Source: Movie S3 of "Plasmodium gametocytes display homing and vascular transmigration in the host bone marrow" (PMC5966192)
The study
The authors use the rodent malaria parasite Plasmodium berghei and intravital microscopy of anaesthetised mice to study where parasite stages are found in host tissues, especially bone marrow and spleen, and how they behave there over time. Gametocytes are the stages that transmit to mosquitoes; they sit inside red blood cells.

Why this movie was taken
To follow individual gametocytes in relation to blood vessels in living tissue. It is a compilation of five clips. Parasites express mCherry (red in the colour frames). Clip 1 is from Flk1-GFP mice (GFP in vascular endothelium; the legend says the vasculature is marked in white), given purified mature gametocytes. Clips 2-5 are from UBC-GFP mice (GFP in all host tissues); the legend gives spleen for these but mentions bone marrow for clip 4, so the organ there is unsure. Some frames are greyscale; the text available does not say which channel this is. Arrowheads or letters are author annotations. The printed clock is in seconds and applies to each clip separately; frames are probably 0.2 s apart. Scale bar 20 µm according to the legend.

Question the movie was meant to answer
How do individual gametocytes move over seconds, and where are they relative to the vessel wall?

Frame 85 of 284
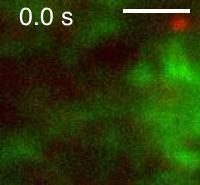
A Plasmodium berghei gametocyte is a sexual-stage parasite living inside a red blood cell, and it must be in circulating blood to be taken up by a mosquito. Spleen and bone marrow have wide, thin-walled sinusoids and a cell-rich tissue space where blood cells can slow down, squeeze through slits or lodge. In rodent and human malaria, gametocytes are known from other work to develop in bone marrow outside the vessels, so mature ones must at some point cross back into blood. This clip tests whether a parasite is carried by flow, held at a wall, or moving within the tissue.

At the clip's time zero, one compact mCherry signal, about 5 µm across and so consistent with one infected red cell, lies just beyond a mass of strongly GFP-positive host cells. The broad, patchy GFP suggests a UBC-GFP mouse, in which brightness reflects host cells generally and does not mark endothelium. The GFP-poor zone crossing the tissue may be a vessel lumen, since mature red cells and plasma probably carry little GFP, but dim or out-of-focus tissue would look similar. Its faint, diffuse mCherry-channel signal is probably background. No vessel wall is resolved, so whether the parasite is inside or outside a vessel, and whether it is moving, remains open.

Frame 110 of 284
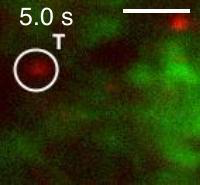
A second parasitised cell is now travelling through the tissue while the first stays lodged. The newcomer is absent at 3.4 s, enters the GFP-poor zone by 3.8 s, and by 5.0 s has moved about 10 µm toward the GFP-rich host cells, averaging roughly 8 µm/s. The resident parasite barely shifts over the same 5 s, so tissue motion cannot explain this. Host-cell brightness rises and falls about twice a second, probably as breathing changes the focal plane, yet no parasite was seen there at 0.0 or 2.4 s in a similar plane, which favours real arrival.

Passage through the GFP-poor zone supports its being a blood-filled space. The pace is far below typical free flow in blood vessels, so the infected cell is probably carried by slow sinusoidal blood or hindered by contacts, though movement in depth is unmeasured. The authors' legend uses "T" for transmigration, a parasite crossing out of a vessel; that is their reading of this cell, because no wall is visible along its path here. The resident's retention does not show whether it adheres to a wall or sits outside the vessel.

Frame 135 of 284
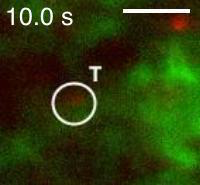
The travelling parasitised cell moves in a stop-and-go way, which suggests that something along its path hinders it. It covers about 7 µm between 5.0 and 6.0 s, then only about 2 µm by 7.6 s and another 2 µm by 9.2 s, near the edge of the GFP-poor zone. It then resumes in the same general direction, covering about 3-4 µm by 10.0 s. The resident parasite stays in place, so whole-tissue displacement cannot produce this pattern.

Blood pressing a deformable infected red cell through a narrow passage, a brief contact with a wall or host cell, or intermittent sinusoidal flow could each explain the pause. The mCherry signal is compact while the cell lingers, then faint and elongated beside GFP-positive host cells at 10.0 s. From 9.4 s it fades each time the host GFP brightens and recovers as the GFP fades, so the breathing-related focal cycle explains much of that change; the cell has probably shifted in depth, and squeezing or a wall crossing is not shown. Nothing here requires self-propelled movement by the parasite.

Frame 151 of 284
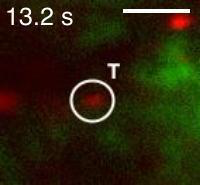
The travelling infected cell goes through a second pause and release, again consistent with intermittent hindrance along its route. It shifts by less than 1 µm from 10.0 to 11.6 s, advances about 2 µm by 12.6 s, then covers roughly 3 µm in 0.6 s toward the GFP-rich host cells. The resident stays in place, so this is movement relative to the tissue. Blood flow working against wall contact or a narrow passage could explain it, as could pulsing flow, though depth remains unmeasured.

The faint, stretched shape at 10.0 s is now weak evidence for squeezing: the signal becomes compact again almost on the spot, and the traveller and resident both dim at 12.2 s as host GFP brightens, pointing to a focal shift.

At 13.2 s another mCherry signal appears at the far edge of the GFP-poor zone, behind the traveller. If it is a third parasite arriving, that zone is probably a blood route, but one sighting does not establish its motion.

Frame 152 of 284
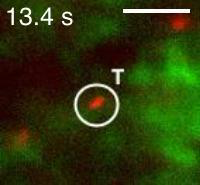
The traveller keeps creeping at about its usual pace, advancing roughly 1.3 µm in 0.2 s (about 6-7 µm/s), while the resident parasite moves under 0.5 µm. The traveller's mCherry signal sharpens into a short oblong, about 5 by 3 µm, as GFP from host cells brightens and the resident dims. This fits a focal shift with the two parasites at different depths, so the oblong may be the infected cell's true outline or its tilt and need not mean squeezing.

The third mCherry signal has left its place at the far edge of the GFP-poor zone, and a fainter one now lies about 12 µm away, overlapping GFP-positive cells. If these are one parasite, it moved at nearly 60 µm/s, which would suggest carriage by blood and an uneven flow that leaves the traveller hindered or in a slower path. However, two parasites passing in and out of focus could look the same. The overlap with GFP does not show exit from a vessel.

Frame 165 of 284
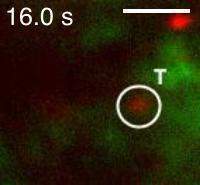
The traveller now glides almost without interruption, as expected if blood carries the infected cell through a less obstructed stretch. It covers about 11 µm between 13.4 and 15.2 s, at a sustained 5-7 µm/s, then slows to roughly 3 µm/s as it nears the GFP-rich host cells. The resident shifts by less than 0.5 µm throughout, so only one of the two parasites is being moved through the tissue.

The third infected cell passes straight through. At 13.6 s it is a further 13-14 µm along nearly the same heading, which matches its previous step and gives about 65 µm/s, and by 13.8 s it has left the field. Two parasites blinking in and out of focus would not line up like this, so it was probably carried by blood, ten times faster than its neighbour a few cell widths away. Flow in this small region is therefore uneven, or the two cells lie in different channels or depths.

The traveller's outline goes from oblong to nearly round and back, which could reflect tumbling, bending or focus. It blurs at 15.6 and 16.0 s but is sharp and bright at 15.8 s, in step with the host GFP, so a focal cycle explains the dimming and entry between host cells is not shown. The faint mCherry behind it at 15.6-16.0 s stays where a weak signal has appeared since the first second of the clip, so it is a fixed source, either a retained parasite or autofluorescence.

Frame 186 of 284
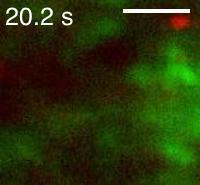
The travelling infected cell changes course and skirts the GFP-rich host cells. From 16.0 to 16.8 s it turns, then follows their edge at about 3 µm/s, rising to roughly 5 µm/s by 19.6 s, about 13-14 µm of path in all. The resident again barely moves. Such a turn fits a cell carried along a bending channel or deflected by a wall or packed cells, although no wall is resolved. It weakens the idea that the traveller was entering between those cells.

The traveller is now visible only in the moments when host GFP fades, whereas around 13.4 s it was sharper when GFP rose, so it has probably changed depth relative to the tissue. It is last seen at 19.6 s. It is missing at 20.0 s, although the focal plane is then the one in which it had been visible, so it has moved on or gone deeper; departure from a vessel is not shown.

The faint mCherry behind it reappears in the same place at 18.8 s, so that fixed source is not following the traveller. At 20.0-20.2 s another signal appears at the far edge of the GFP-poor zone, close to where the traveller itself came in at 3.6-3.8 s, which suggests a second arrival by the same route.

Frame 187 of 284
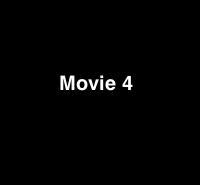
The tissue is not shown here: a title card ends the third clip and introduces the fourth, so the traveller's disappearance and the signal at the far edge of the GFP-poor zone cannot be followed further.

The finished clip shows three behaviours within one small piece of tissue. One infected cell stayed lodged for the full 20 s beside the GFP-rich host cells. Another crept past at a few micrometres per second, with pauses and a turn. A third shot through at about 65 µm/s between 13.2 and 13.6 s. Local retention, hindered transport and fast transit therefore coexist, most simply because blood moves some cells freely, some through tight or slow paths, and leaves others trapped, adherent or outside the flow. No vessel wall was resolved, so none of the three can be placed inside or outside a vessel.

The next clip should again show UBC-GFP host tissue, possibly bone marrow rather than spleen. Its parasites should not be treated as the same cells, nor its clock as a continuation.

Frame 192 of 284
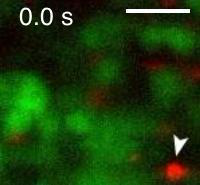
A new piece of UBC-GFP host tissue opens at this clip's own time zero, with one parasitised cell singled out by the authors. Its mCherry signal is bright, compact and about 6 µm across, which fits a single infected red cell close to the focal plane. It lies in a GFP-poor area beside a broad mass of GFP-positive cells. That area could be sinusoid lumen, or tissue filled with dim or out-of-focus cells.

Several host cells stand apart here as rounded bodies roughly 7-9 µm across, a size typical of leukocytes, and gaps separate them. A cell-rich tissue space in either spleen or bone marrow could look like this, so the organ stays unsure.

Fainter mCherry-channel patches lie among these cells. They may be parasites at other depths or, especially where GFP overlaps, autofluorescent phagocytes. One time point cannot show whether the marked cell is lodged or moving, and no vessel wall is resolved.

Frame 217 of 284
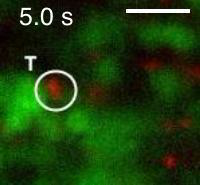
The marked infected cell races in, dims as it passes over GFP-positive host cells, and is then slowed at a bend. It can be followed through nearly every frame: it moves at roughly 27-45 µm/s from 0.0 to 0.8 s, falls to about 8-14 µm/s by 1.4 s, and almost stops at about 1.6 s. It then turns sharply, runs at roughly 8-16 µm/s until 3.4 s, and slows again to about 3 µm/s beside the brightly GFP-positive mass, while the host cells barely shift.

This fits an infected red cell carried by blood into a narrower or slower branch, where walls or packed cells hinder it. At 2.8 s its outline is stretched along its path, which could mean deformation or tumbling. Its dimming at 0.6-1.0 s suggests that it travels beneath host cells there, and it dims again by 5.0 s, so its depth probably changes.

Other mCherry signals come and go, one of them bright for a single frame at 0.6 s, suggesting that parallel spaces carry faster blood traffic. Several patches stay put and could be lodged parasites or autofluorescent phagocytes. The authors' switch from arrowhead to "T" at 0.4 s, from circulating to transmigrating in their scheme, falls at the edge of the GFP-positive cells. No vessel wall is resolved, so crossing is not shown.

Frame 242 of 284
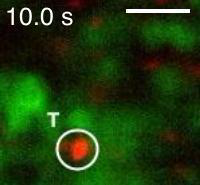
A second infected cell retraces the path of the first, so the two share a conduit through this cell-crowded tissue. The first cell skirts the bright GFP-positive mass at about 5-6 µm/s until 5.8 s, then slows to about 2-3 µm/s, and its signal fades and recovers near the same place around 7.0-7.2 s, probably as its depth changes.

The second cell enters at 7.6 s where the first was at 0.0 s. It moves at roughly 28-47 µm/s until 8.4 s, dimming over the same GFP-positive cells, then brakes: it moves about 5 µm by 9.2 s and 2-3 µm by 10.0 s. Its positions stay within about 2 µm of the first cell's track, and it slows almost to a stop at the same bend. A fixed narrow channel or gap in which blood flow slows explains this better than random wandering, and nothing requires the parasites to steer. A dim signal that has barely moved since 7.4 s lies just beyond the bend and could add crowding.

The GFP overlapping the second cell falls as it advances, which favours overlying tissue over carriage inside a GFP-positive phagocyte. Several small mCherry signals also flit through the GFP-poor area nearby. No wall is resolved, so whether this route lies inside a vessel or in the tissue space remains open.

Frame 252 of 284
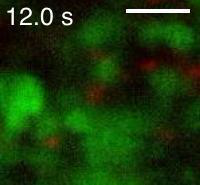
The second infected cell keeps to the first cell's route, turning at the same bend, then drops out of view. It advances about 4 µm between 10.0 and 10.8 s, roughly 5 µm/s, still within 1.5 µm of the first cell's track, so its near-stop at the bend was brief. It shrinks and dims from 10.6 s and is gone at 11.0 s, probably by leaving the focal plane, so it is not seen to follow the first cell on toward the bright GFP-positive mass.

At 11.0 s only a faint mCherry signal remains a few micrometres to the side of that route, and it moves less than 3 µm by 12.0 s. It may be the slow dim neighbour uncovered, which fits its position best, or the traveller itself, now deeper and held up. The authors' circle ends at 10.8 s, so they do not settle it.

A pocket about 5-6 µm wide, poor in GFP, is exposed where the traveller had been. This suggests the cell passed through a small lumen or a gap between host cells, but no endothelium is marked, so crossing is not shown.

Compact signals that change place from frame to frame elsewhere in the GFP-poor tissue, as at 11.6 and 11.8 s, may be other parasites passing quickly. Other mCherry patches barely shift, consistent with retention or autofluorescence.

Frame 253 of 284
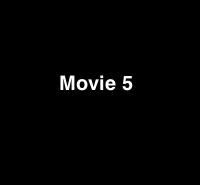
No tissue is visible at this point: a title card ends the fourth clip and introduces the fifth, so the fate of the faint mCherry signal at 12.0 s, a deeper traveller or its slow neighbour, stays unresolved.

Over 12 s, the fourth clip showed two infected cells taking the same route about 7.6 s apart. Each came in at roughly 30-45 µm/s, dimmed over the same GFP-positive cells, and braked to a few micrometres per second at the same bend beside them. A repeated path with repeated braking points to a fixed passage in the tissue that sets the pace, with blood flow as the likely drive, and leaves little need for parasite steering. The authors describe these as gametocytes moving through bone marrow parenchyma, but without marked endothelium neither cell could be placed inside or outside a vessel here. The stationary mCherry patches are weaker evidence for retention than the third clip's resident parasite, because some may be autofluorescent phagocytes.

The fifth clip should again be UBC-GFP host tissue, spleen according to the legend, with new parasites and its own clock.

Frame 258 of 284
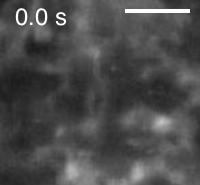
A new field of host tissue opens at the fifth clip's own time zero, and no parasite is in view yet. The greyscale is probably the host GFP channel, shown as the vasculature is in the compilation's first clip, and no mCherry signal is overlaid on it in this frame. The darker spaces, roughly 10-17 µm across, could then be blood-filled sinusoids or pulp spaces, because mature red cells and plasma probably carry little GFP. The brighter compact spots, about 4-6 µm across, are best read as strongly GFP-positive leukocytes.

A faint strand 2-3 µm wide runs between two dark spaces for about 15 µm, and a second, fainter limb lies about 4 µm to the side of its lower part. They could be a thin partition such as a sinusoid wall, a stromal cell process, or the two edges of a narrow channel about the width of a red cell. One time point shows neither motion nor blood flow; a strand that stays put would favour tissue structure.

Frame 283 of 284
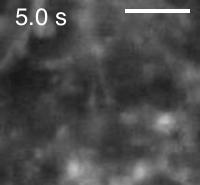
The infected cell passes from one side of a thin GFP-positive strand to the other, pausing and deforming as it does so, the movie's most suggestive case of a red cell squeezing past a host barrier. Its mCherry signal is absent at 0.0 s, appears in the dark space at 0.2 s, approaches at about 13 µm/s until 0.8 s and 6-7 µm/s until 1.6 s, then turns and creeps at about 2 µm/s beside the strand. From 2.6 to 3.6 s it is bent, rod-like or two-lobed, up to about 8 µm long, lying across one limb. At 3.8 s it is compact again on the far side, in the gap of about 4.7 µm between the two limbs, where it just fits.

It then leaves quickly, at roughly 13 µm/s to 4.4 s, toward the junction of the limbs. A faint mCherry signal lies beside the junction at 4.6 s, implying about 30 µm/s if it is the same cell, and nothing is left at 4.8 s.

Slow entry, thinning and quick release fit a deformable cell pushed by blood through a slit into a narrow channel; mature P. falciparum gametocyte-infected red cells are known to become deformable enough to pass the spleen (PMC4423841). The authors change the mark from "T" to an arrowhead at 3.8 s, and in clip 1 the arrowhead means circulating in a vessel, so they probably read this as crossing and then carriage. The limbs remain afterwards, so they are host tissue. The signal also fades sharply at 2.2-2.4 s, so the cell's depth changes; passing over or under the strand cannot be excluded, and the strand is not proven to be endothelium.

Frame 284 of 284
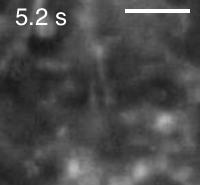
The infected cell has not returned to the partition, while the partition itself remains. Its two converging GFP-positive limbs and the bright junction between them are at least as distinct at 5.2 s as at 5.0 s, and the brightest host cells hold their places. A field-wide loss of focus is therefore a poor explanation for the missing mCherry signal. The cell was speeding up toward the junction when last seen, so it most likely moved on, along the plane or in depth, though its exit from the field was not seen.

Dim GFP in and around the darker spaces changes shape over these 0.2 s. Weakly labelled blood cells could be passing there, but the change is close to noise.

Across the clips I could follow, infected cells were retained, crept with pauses, shot through, took the same route one after another, or deformed while passing a host barrier. Blood pushing deformable red cells through crowded sinusoids or slits could probably explain this without parasite motility. In clip 5 the infected cell changed sides of a thin host strand, at least in projection; without marked endothelium or depth, that strand cannot be confirmed as a vessel wall.

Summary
Gametocytes ride inside red cells, so in spleen and bone marrow their movement probably depends on blood flow, passage width and contact with host cells. The notes cover clips 3-5; clips 1 and 2 are described only here. In clip 3 (0-20.2 s), one infected cell stayed lodged beside GFP-rich host cells. A second entered by 3.8 s, crept at about 3-8 µm/s with pauses (7.6-9.2 and 10.0-11.6 s), turned at 16.0-16.8 s and was last seen at 19.6 s, while a third crossed at about 65 µm/s (13.2-13.6 s). In clip 4 (0-12.0 s), two infected cells took the same route 7.6 s apart, each entering at roughly 30-45 µm/s and braking to a few µm/s at the same bend. In clip 5 (0-5.2 s), an infected cell paused at a thin GFP-positive strand, became bent and two-lobed by 3.6 s, was compact on the other side at 3.8 s and left quickly. Uneven blood flow through tight passages could explain all this; nothing requires parasite motility.

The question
The movie answers how the cells move quite well. Over seconds, infected cells stayed in place, crept unevenly, or shot through. Frames 85-186 show all three in one field, and the resident parasite rules out whole-tissue drift. Frames 192-252 show that the local passage sets the pace, because a second cell repeats the first one's path to within about 2 µm.

Position relative to the vessel wall is answered only in part. Clip 1 (frames 6-51) is the one clip with labelled endothelium. Twice, at 0.2-0.6 and 7.4-7.6 s, an infected cell lies over labelled vessel, moving at up to about 130 µm/s in the first case. Then, after one frame with no signal, an infected cell is seen in unlabelled tissue (1.0-1.4 and 8.0-8.4 s). The authors read this as leaving the vessel, but the unseen gap spans about 19-26 µm, so one cell is assumed and the crossing itself is not captured. Clip 5 shows a cell changing sides of a thin host strand, but UBC-GFP marks host cells generally and depth was unmeasured, so that strand may or may not be a vessel wall.

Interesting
1. In clip 5 the infected cell lay across a persistent strand, deformed, then rounded up within a gap about 4.7 µm wide and accelerated. In clip 2 an infected cell likewise stalled, formed two lobes about 11-12 µm long in all (2.4-3.0 s) and was released by 3.4 s. Passage through a slit would explain both. The shape changes are fairly certain, the slit is not. Fast volumetric imaging with labelled endothelium and red-cell membrane would test it.

2. Two cells in clip 4 repeated one path and one braking point. This is fairly certain and suggests a fixed conduit more than parasite steering. Plasma dye, with uninfected red cells tracked along the same path, would show whether it is a lumen.

3. Several mCherry patches in clip 4 persisted from 0.0 to 12.0 s, some overlapping GFP-positive cells. They could be lodged parasites, phagocytosed parasite material or autofluorescence. Their persistence is fairly certain, their identity unknown. Uninfected controls, macrophage labelling and a parasite-viability marker would distinguish these.

